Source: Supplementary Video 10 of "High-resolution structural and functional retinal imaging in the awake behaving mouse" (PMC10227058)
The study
The authors hold mice (C57BL/6J background) by a headplate above a running wheel and image the retina without anaesthesia, using commercial scanners and an adaptive optics scanning light ophthalmoscope (AOSLO), to compare awake and anaesthetised eyes.

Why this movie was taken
It follows eye motion in one mouse, first awake (baseline), then for about 2 h after ketamine/xylazine (KX) injection. A 1D beam is scanned at 15 kHz across a major retinal blood vessel and successive lines are joined into a space-time image; eye motion across the vessel shears the vessel's profile. Top: line-scanned image, time 0-1.0 s left to right, scale bar 100 µm, state or minutes post injection printed above. Bottom left: eye motion velocity (mm/s) over 1 s. Bottom right: Fourier transform (FT) of velocity, power (a.u.) against frequency, 0-500 Hz. Both plots stack traces along exam time (0-120 min); green is awake, magenta to cyan are traces after injection, and red marks the injection.

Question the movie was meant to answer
How do the velocity and frequency content of eye motion compare between the awake state and successive times after KX injection?

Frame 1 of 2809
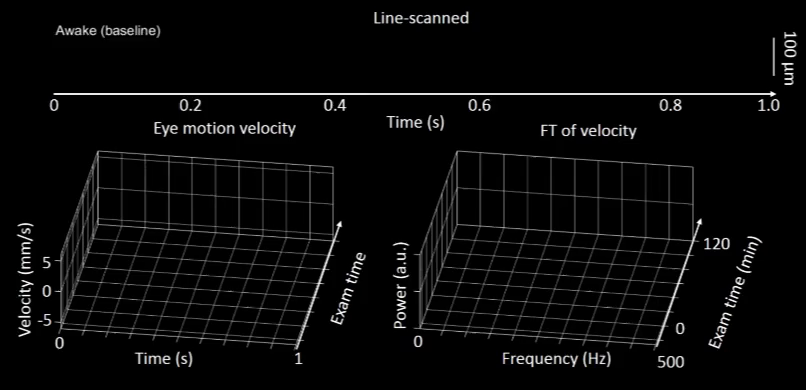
The system is the eye of a head-fixed, awake mouse, with a major retinal blood vessel as the landmark: the vessel is anchored in the retina, so when the eye rotates, the vessel is carried sideways through the scanned line. Six extraocular muscles hold and turn the eye, driven by brainstem motor neurons that combine saccade commands, gaze-holding signals and vestibular reflexes. With the head clamped, the vestibular drive should be small, though running, breathing and heartbeat can still push the eye through the head and orbit. Mice lack a fovea, and in other studies head-fixed mice hold their gaze fairly steady between occasional saccades.

The experiment will test how ketamine, which blocks NMDA receptors, and xylazine, which activates alpha-2 adrenergic receptors and quiets noradrenergic arousal, change this motion. Losing cortical and brainstem control might still the eye, or might leave slow drift and breathing-driven movement exposed; the velocity and its frequency spectrum can separate these. Only motion across the vessel is measured, and pulsation of the vessel wall could add a little.

The animal is labelled awake at baseline, before any drug, but the vessel strip and both plots are still empty, so its eye motion cannot yet be judged.

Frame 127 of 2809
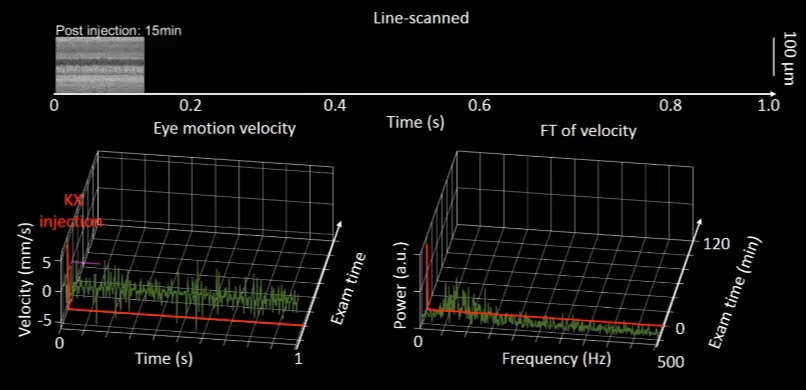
While awake, the mouse's eye is never still: a fast tremor shakes the retina continuously, so the vessel's edges are serrated by several micrometres and velocity swings both ways, at times approaching 5 mm/s. Power is concentrated at roughly 50-130 Hz and falls off toward 500 Hz, too fast for breathing or heartbeat to be the main drive. The likely source is extraocular motor-unit firing driven from the brainstem. Human ocular microtremor, at about 70-130 Hz, is attributed to this drive, slows under anaesthesia and was undetectable in a denervated eye; whether the units fire in synchrony is less settled (PMC10471653). Another awake recording from this study shows a similar hump in every sample over 10 h, so the tremor is not a passing state. Tremor of head or body muscles, or headplate vibration, could contribute. Near 0.15-0.2 s the vessel also shifts by about 20 µm and largely returns, perhaps a brief muscle twitch. The gaze steadiness mentioned earlier therefore hides constant small motion.

At 15 min after KX, the vessel runs nearly straight and its velocity stays close to zero, so the tremor has largely gone. Ketamine/xylazine has probably reduced brainstem drive to the eye muscles, but only about 0.12 s is drawn, too little to judge slow drift or breathing.

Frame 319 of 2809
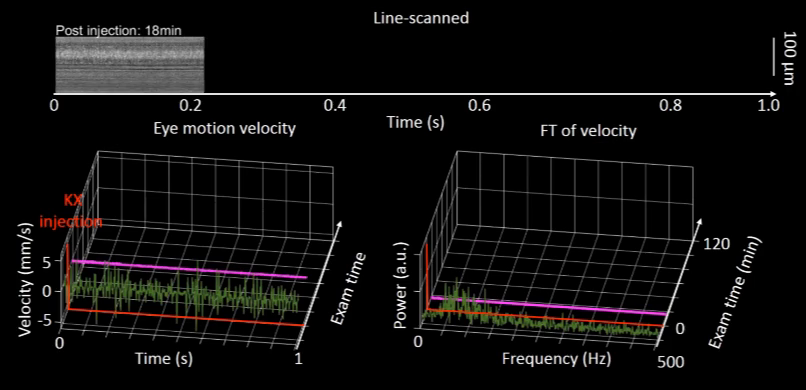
Under ketamine/xylazine the eye stays almost still. From 15 to 17 min after injection the completed recordings each cover a full second, and velocity hugs zero while the awake 50-130 Hz power is flattened across the spectrum; the 18 min strip has only begun. The loss therefore holds beyond the short first sample. This weakens constant instrument vibration as the source of the awake tremor, since that should survive anaesthesia. It fits reduced motor-neuron drive to the eye muscles, although loss of head and body muscle activity would look similar.

The eye is not perfectly fixed. At 17 min the vessel and its neighbouring layers bend gently by about 2 µm, in waves roughly 0.3 s apart, too slowly to register at this velocity scale. Breathing or the heartbeat could move the eye this way. Between recordings the retinal profile also shifts by tens of micrometres and changes pattern. That could be slow gaze drift as muscle tone relaxes, or realignment by the operator; separate one-second samples cannot tell which.

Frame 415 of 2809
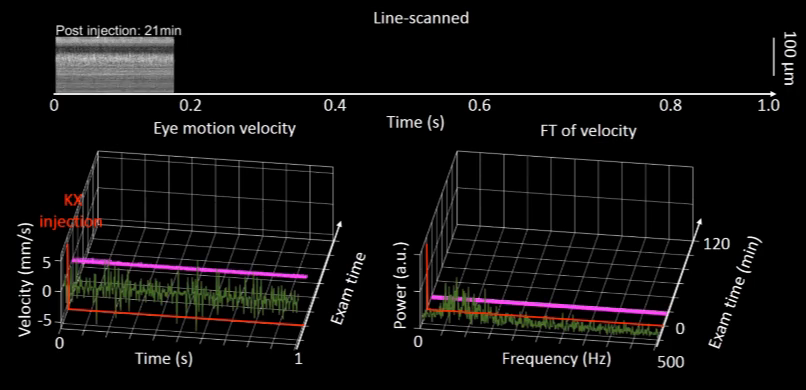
The anaesthetised eye stays quiet: the 18 and 19 min recordings each complete a full second with velocity near zero and no return of the awake 50-130 Hz power, and the start of the 21 min strip looks equally straight. Such steady suppression suggests the drugs still hold down the drive to the muscles that shake the eye.

At 18 min the retinal lines beside the vessel still bend by a few micrometres over tenths of a second, so slow motion persists, perhaps from breathing. Between 18 and 19 min the vessel profile shifts by about 15 µm, again either drift or realignment.

With the tremor gone, the vessel's bright band looks grainy from line to line while neighbouring tissue forms continuous streaks. Blood cells crossing the beam probably cause this, which would mean the vessel remains perfused.

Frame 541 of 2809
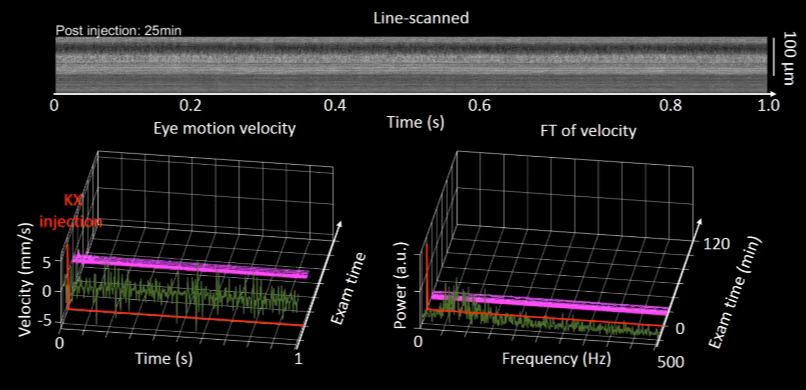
The eye remains deeply quiet from 21 to 25 min after injection, but its velocity record is no longer perfectly flat. The 21 min trace finishes close to zero. A few small, brief spikes then appear in roughly the first tenth of a second at 23 min, and by 25 min a faint roughness runs along the velocity traces, still far below the awake swings. Power rises only slightly and across all frequencies, without rebuilding the awake 50-130 Hz hump.

The eye-muscle tremor has therefore probably not restarted. The vessel and the tissue beside it show almost no fast jitter in common, so the spikes may be tracking error from the grainy blood column in a slightly fainter image. Very small muscle twitches, moving the retina by a fraction of a micrometre, cannot be excluded.

At 23 min the retinal streaks drift by about 4 µm, mostly in the first quarter second, whereas at 25 min they run nearly straight. In other work C57BL/6 mice under this mixture breathe about 150 times a minute (PMC6145541), so every one-second sample should hold at least two breaths. Breathing alone therefore does not easily explain a bend in one sample and not the next; a small slow gaze drift fits the 23 min movement better.

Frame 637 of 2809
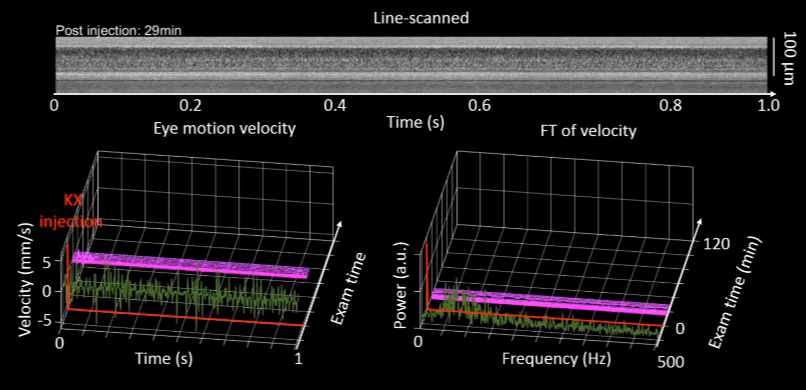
The ketamine/xylazine-treated eye remains almost motionless through 27 and 29 min. Both recordings run a full second with velocity near zero and only low, flat power, so the 50-130 Hz tremor has not returned. In other work, deep anaesthesia from this drug mixture commonly covers this period (PMC6145541), so the drive to the eye muscles is probably still strongly suppressed.

The vessel now lies with both edges in view, about 60-65 µm apart, and each runs nearly straight while the blood between them stays grainy. Faint roughness persists in the velocity traces without visible matching motion of the edges, which favours tracking error from moving blood cells over muscle twitches.

The vessel shifted by roughly 15 µm between 25 and 27 min, then kept nearly the same position at 29 min. Such a step followed by stability fits realignment better than steady gaze drift, though movement between recordings was not captured.

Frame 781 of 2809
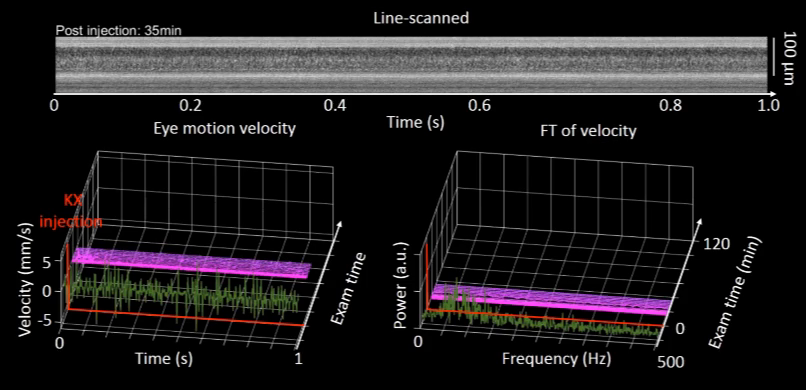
The mouse's eye stays quiet from 31 to 35 min after injection: each recording completes a full second with velocity near zero and low, flat power, so nothing suggests that drive to the eye muscles is recovering.

The more useful result is how steady gaze is between recordings. The vessel keeps the same position to within a few micrometres from 29 to 35 min, so any net gaze drift across it was very slow, unless the operator corrected for it between samples. This supports realignment over continuous drift for the earlier 15 µm steps, although the eye could also have settled as muscle tone stabilised.

The vessel also stays about 60-65 µm wide with a grainy blood column, so it probably remains perfused, without obvious dilation or constriction. Its edges bend very little at 31-35 min, so any breathing-driven motion within these samples must be small. The image dims at 33 min and recovers by 35 min, which argues against steadily worsening clouding of the cornea or lens.

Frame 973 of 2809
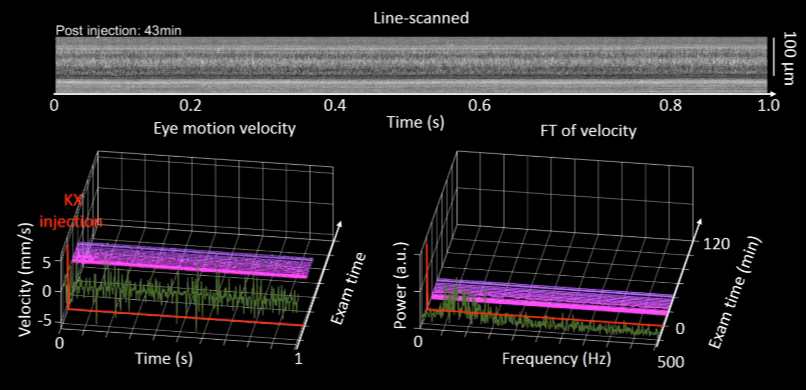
The mouse's eye remains stilled by ketamine/xylazine through 43 min after injection: the velocity record stays near zero and its spectrum low and flat, with no 50-130 Hz hump. The brainstem and muscle activity behind the awake tremor has therefore probably not begun to recover.

Gaze holds its position less well between recordings than the 29-35 min samples suggested. The vessel keeps its place at 37 min, shifts by several micrometres by 40 min, stays there at 41 min, then lies roughly 15-20 µm away at 43 min. Plateaus separated by steps again suggest realignment, but an unrecorded eye movement or faster drift could do the same. At 43 min the vessel edge bends by only about 2 µm within the second, so slow motion is slight.

Across that last step the blood column also widens from about 65 µm to roughly 75-80 µm, and its centre becomes brighter than its margins. A change of width, pattern and position together suggests that the beam now crosses another place along the vessel, or crosses it more obliquely, rather than that the vessel dilated. Cells concentrated mid-stream could contribute to the bright centre, so a change in flow cannot be inferred.

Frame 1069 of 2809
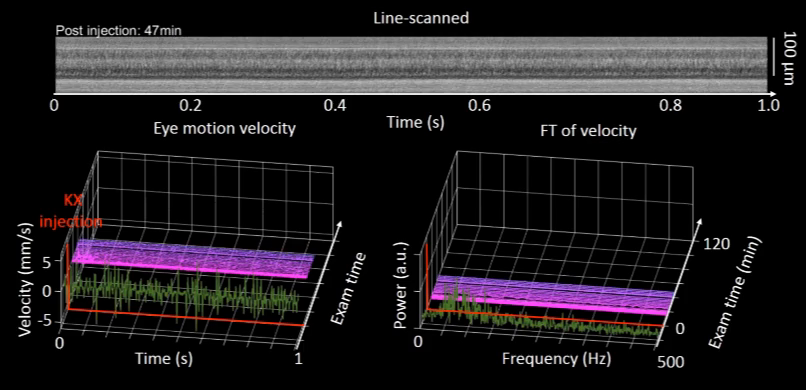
The mouse's eye is still held quiet by ketamine/xylazine at 45 and 47 min: both recordings complete a full second with velocity near zero and low, flat power, and the awake 50-130 Hz hump has not returned. In other work, a single dose gave C57BL/6 mice about 41-44 min of surgical tolerance on average, beginning roughly 10 min after injection, with wide variation between animals (PMC6145541). This mouse may therefore be near the end of deep anaesthesia, but no reflex or breathing measure here shows how deep it is.

The vessel stays within a few micrometres of its 43 min position, so the step before 43 min was followed by another plateau. That again favours realignment over steady gaze drift, although an unrecorded eye movement that then settled would look the same. At 45 min the retina drifts by about 3 µm within the second, too slowly to register as velocity.

The blood column remains grainy, with a brighter middle and darker margins at both times. This pattern could reflect how cells are distributed across the stream, or simply an unchanged focus and beam position.

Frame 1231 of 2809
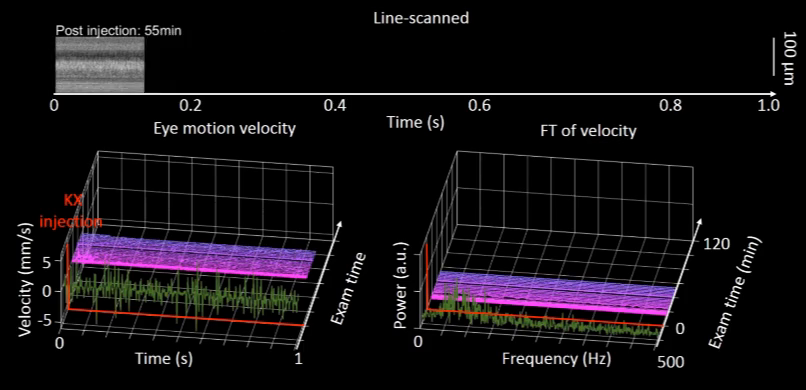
The ketamine/xylazine-treated eye stays quiet: recordings at 49, 51 and 53 min each run a full second with velocity near zero and no 50-130 Hz hump. The drive behind the tremor has therefore probably not recovered. Slight slow motion persists, since at 51 min the vessel edge bends by about 2 µm in waves roughly 0.3 s apart, perhaps with breathing.

Gaze also holds across the vessel, which keeps its 47 min position within a few micrometres through 53 min. At 53 min the blood column becomes evenly grainy while its edges stay put, so the earlier brighter middle can change without sideways eye movement. By 55 min it is strongly banded and displaced; only 0.12 s is drawn, and refocusing or realignment is likelier than a flow change.

Through 53 min the column stays roughly 75-80 µm wide, wider than the 60-65 µm seen up to 41 min. Because the width changed together with the vessel's position and pattern at 43 min and then held, a new crossing point or angle explains it better than slow dilation.

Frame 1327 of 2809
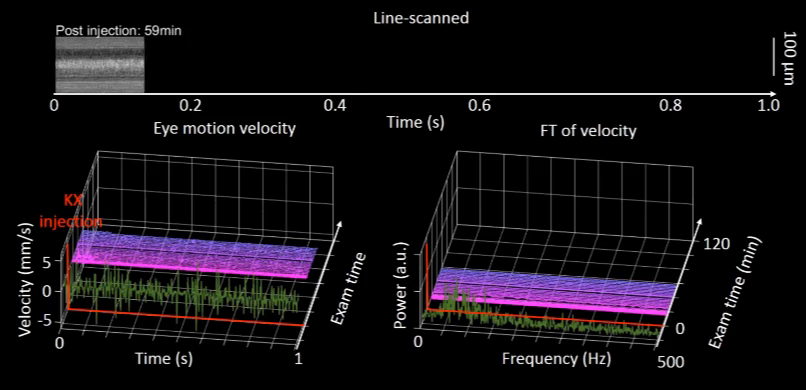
The mouse's eye is still held quiet by ketamine/xylazine about an hour after injection. The recordings at 55 and 57 min each complete a full second with velocity near zero, and the spectrum stays low and flat with no 50-130 Hz hump. The motor activity behind the awake tremor therefore shows no sign of returning, although only 0.12 s of the 59 min strip is drawn. In other work many mice are lightening from this mixture by now, so tremor may stay suppressed beyond deep anaesthesia, but depth is not measured here.

The banding first seen at 55 min persists at 57 and 59 min, with a bright, grainy centre between darker margins, while the vessel shifts by only several micrometres. This was thus a lasting change, best explained by a new focus or beam position, though altered blood-cell distribution cannot be excluded. The graininess suggests that cells are still crossing the beam. With the margins less distinct, this view cannot settle whether the vessel widened.

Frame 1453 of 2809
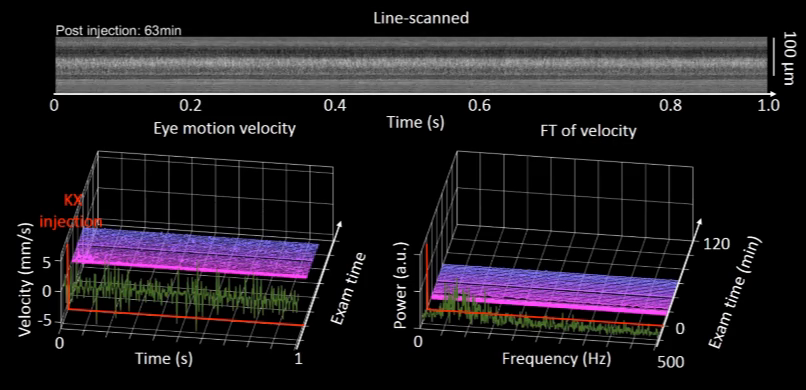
The mouse's eye is still held quiet by ketamine/xylazine just past an hour after injection. Recordings at 61 and 63 min each complete a full second with velocity near zero and low, flat power. The 50-130 Hz hump is still absent, so the motor activity behind the awake tremor shows no sign of recovering.

The vessel runs nearly straight within each recording and stays within several micrometres of its 59 min position, so gaze is also steady across the vessel, unless the operator corrected it between samples. Any breathing-driven motion in these samples must be small.

The blood column and the tissue beside it dim together at 61 min and brighten again by 63 min. A change shared by both points to the eye's optics rather than blood flow, perhaps an uneven tear film or a focus adjustment. The bright, grainy centre persists through this, consistent with continued perfusion.

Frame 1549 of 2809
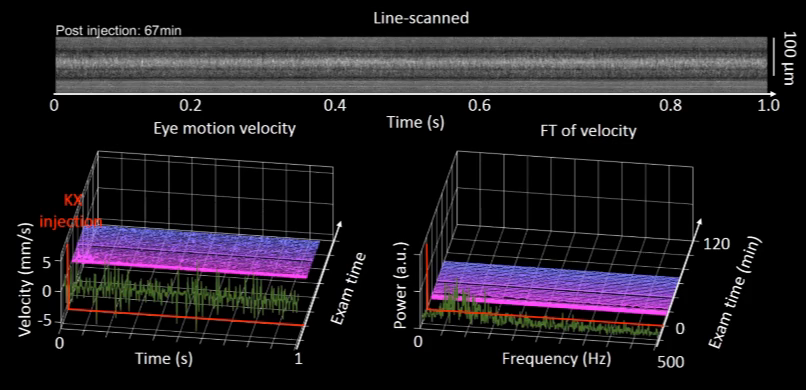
The mouse's eye is still held quiet by ketamine/xylazine at 65 and 67 min. Both recordings complete a full second with velocity near zero and low, flat power, so the motor activity behind the awake 50-130 Hz tremor shows no sign of returning. Faint roughness remains in the velocity traces while the vessel's margins stay smooth, which again suits tracking error from moving blood cells better than muscle twitches.

Gaze also holds across the vessel: its lower margin stays within a few micrometres of its 63 min position and runs nearly straight, leaving little room for breathing-driven motion within these samples. At 67 min the bright centre of the blood column looks narrower and the tissue on its lower side darker, without a matching shift of that margin. Eye rotation therefore does not explain the change. A slight difference in focus or tear film is likeliest, though a different distribution of blood cells is possible.

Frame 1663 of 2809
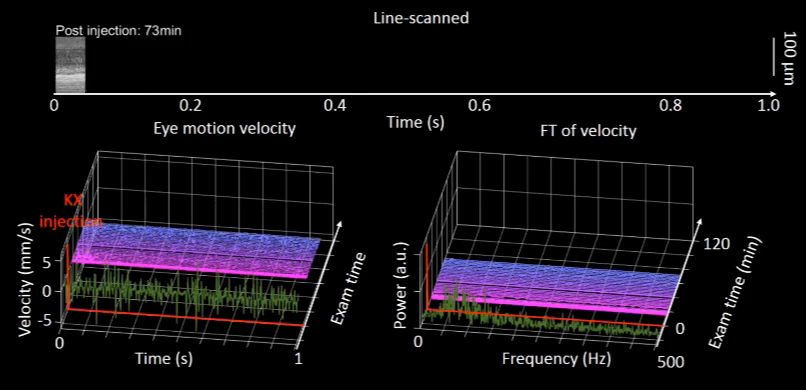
The mouse's eye is still held quiet by ketamine/xylazine at 69 and 71 min. Both recordings complete a full second with velocity near zero and low, flat power, so the motor activity behind the awake 50-130 Hz tremor shows no clear sign of returning. Slow movement is also slight, about 2 µm in each second, no more than in recordings that look straight, so any breathing-driven motion must be small.

From 69 min the blood column loses its bright centre while the tissue along its lower margin brightens, and this pattern lasts into the 73 min strip, of which only about 0.04 s is drawn. That margin moves by only several micrometres, so sideways eye rotation alone cannot explain it. Opposite changes in blood and tissue also argue against simple dimming by the tear film. A shift in focal depth or in position along the vessel is likelier. Graininess remains in the column, consistent with continued perfusion.

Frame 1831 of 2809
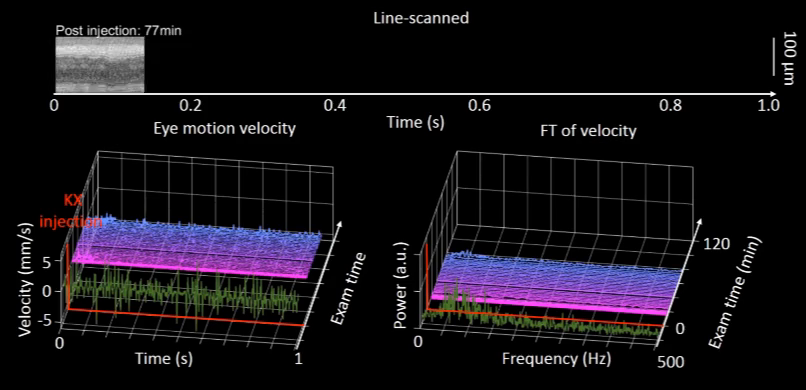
The mouse's eye begins to move again as ketamine/xylazine probably wears off and drive returns to the muscles that shake it. The first sign is tiny. At 73 min velocity still looks flat, yet the vessel and the tissue beside it now jitter slightly together, by less than half a micrometre. At 75 min this shared jitter reaches about half a micrometre, small velocity spikes are scattered through the second, and power rises slightly below about 80 Hz. Blood cells could not move the separate tissue in step, so part of this is real retinal motion rather than tracking error. Most earlier anaesthetised recordings had almost no such shared motion.

At 77 min both vessel edges and the neighbouring tissue bend by about 8 µm near 0.08 s. Velocity swings drawn so far remain well below awake values. Only about 0.12 s is drawn and its spectrum has not yet appeared, so a return of the 50-130 Hz hump cannot be judged. Head or body muscles could contribute. The timing is typical: in other work C57BL/6 mice made their first forward movement about 77-84 min after a single dose (PMC6145541).

The vessel is also displaced by tens of micrometres, with bright tissue on both sides; a gaze shift during lightening anaesthesia or realignment could cause this.

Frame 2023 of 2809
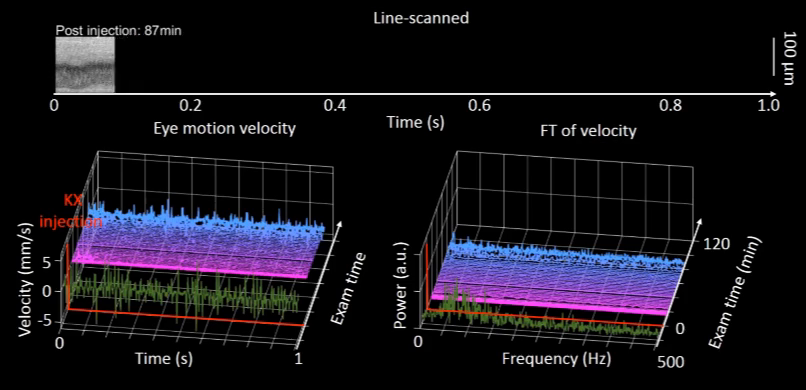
The mouse's eye-muscle drive is probably recovering in bursts as ketamine/xylazine wears off, rather than switching straight back to continuous tremor. At 77 min the vessel and tissue make several brief excursions of about 6-10 µm. One near 0.35 s returns within tens of milliseconds and matches the tallest velocity spike, about 4 mm/s and close to awake peaks, so this is real retinal motion rather than tracking error. An out-and-back jerk resembles the awake twitch near 0.17 s more than a saccade, which normally leaves the eye in a new position.

Small ripples and brief excursions up to about 10 µm follow at 81 min, then repeated waves of 10-15 µm at 83 min, strongest at about 0.25-0.6 s. At 85 min gentler shifts of about 10 µm replace them, so recovery is uneven. The 81 min recording adds no trace to either plot. Power has risen roughly evenly across the spectrum, part of it probably tracking error, with a small peak near 0 Hz at 83 min and no clear 50-130 Hz hump. Perhaps groups of motor units fire together intermittently before continuous firing returns, though retractor bulbi, head or body twitches could move the eye similarly. At 87 min the vessel already undulates, but only about 0.08 s is drawn.

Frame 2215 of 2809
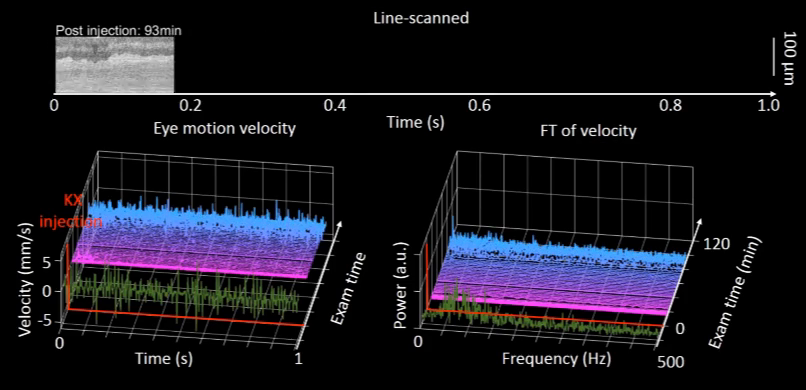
The mouse's eye keeps moving as ketamine/xylazine probably wears off, and the motion changes character between recordings. At 87 and 88 min the vessel and adjacent tissue rise and fall together by roughly 10-20 µm in irregular waves, mostly lasting about a tenth of a second. By 90 min these waves largely subside, leaving fine ripples and a slow drift of about 15 µm across the second. At 91 min both edges ripple every 30 ms or so while the eye drifts about 20 µm across the second. At 93 min the vessel steps by roughly 15 µm near 0.08 s and is still displaced when the drawn part ends, more like a tiny gaze shift than an out-and-back jerk.

Irregular waves fit intermittent motor-unit bursts better than a steady heartbeat, though breathing or body movement could contribute. The ripples at 90 and 91 min are shared by vessel and tissue and reach into the tremor band, so motor activity may be becoming more continuous. Recovery remains partial. Isolated velocity spikes at 88 min come near 4 mm/s, close to awake peaks, but the rest of the trace stays quieter. Power grows as a sharp peak near 0 Hz with the 88 min waves, and the 90 min recording adds a little at roughly 40-130 Hz, without rebuilding the full awake hump.

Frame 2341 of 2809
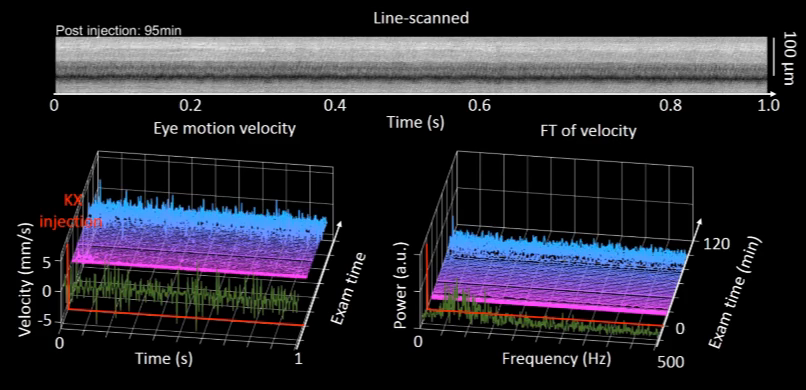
The mouse's eye motion is still returning intermittently: it moves at 93 and 94 min, then falls almost quiet at 95 min. At 93 min the early step is held until about 0.27 s, when the vessel jumps back by roughly 20 µm, past its starting position; it then ripples and drifts partway back late in the second. Held steps could be tiny gaze shifts from sustained eye-muscle pull, although head or body movement could do this too. At 94 min the edge drifts about 20-25 µm, with ripples that fade.

At 95 min the vessel and tissue run nearly straight, drifting by about 5 µm, but they still share a fine jitter of about 0.7 µm that was absent in deep anaesthesia. Motor drive has therefore fallen back without switching off. The vessel's position and appearance have also changed, probably by realignment.

The full awake 50-130 Hz hump is still missing. The 93 min recording adds no trace to either plot. Power rises mainly at higher frequencies as the dim 94 min recording is added; this is more likely tracking error than faster tremor.

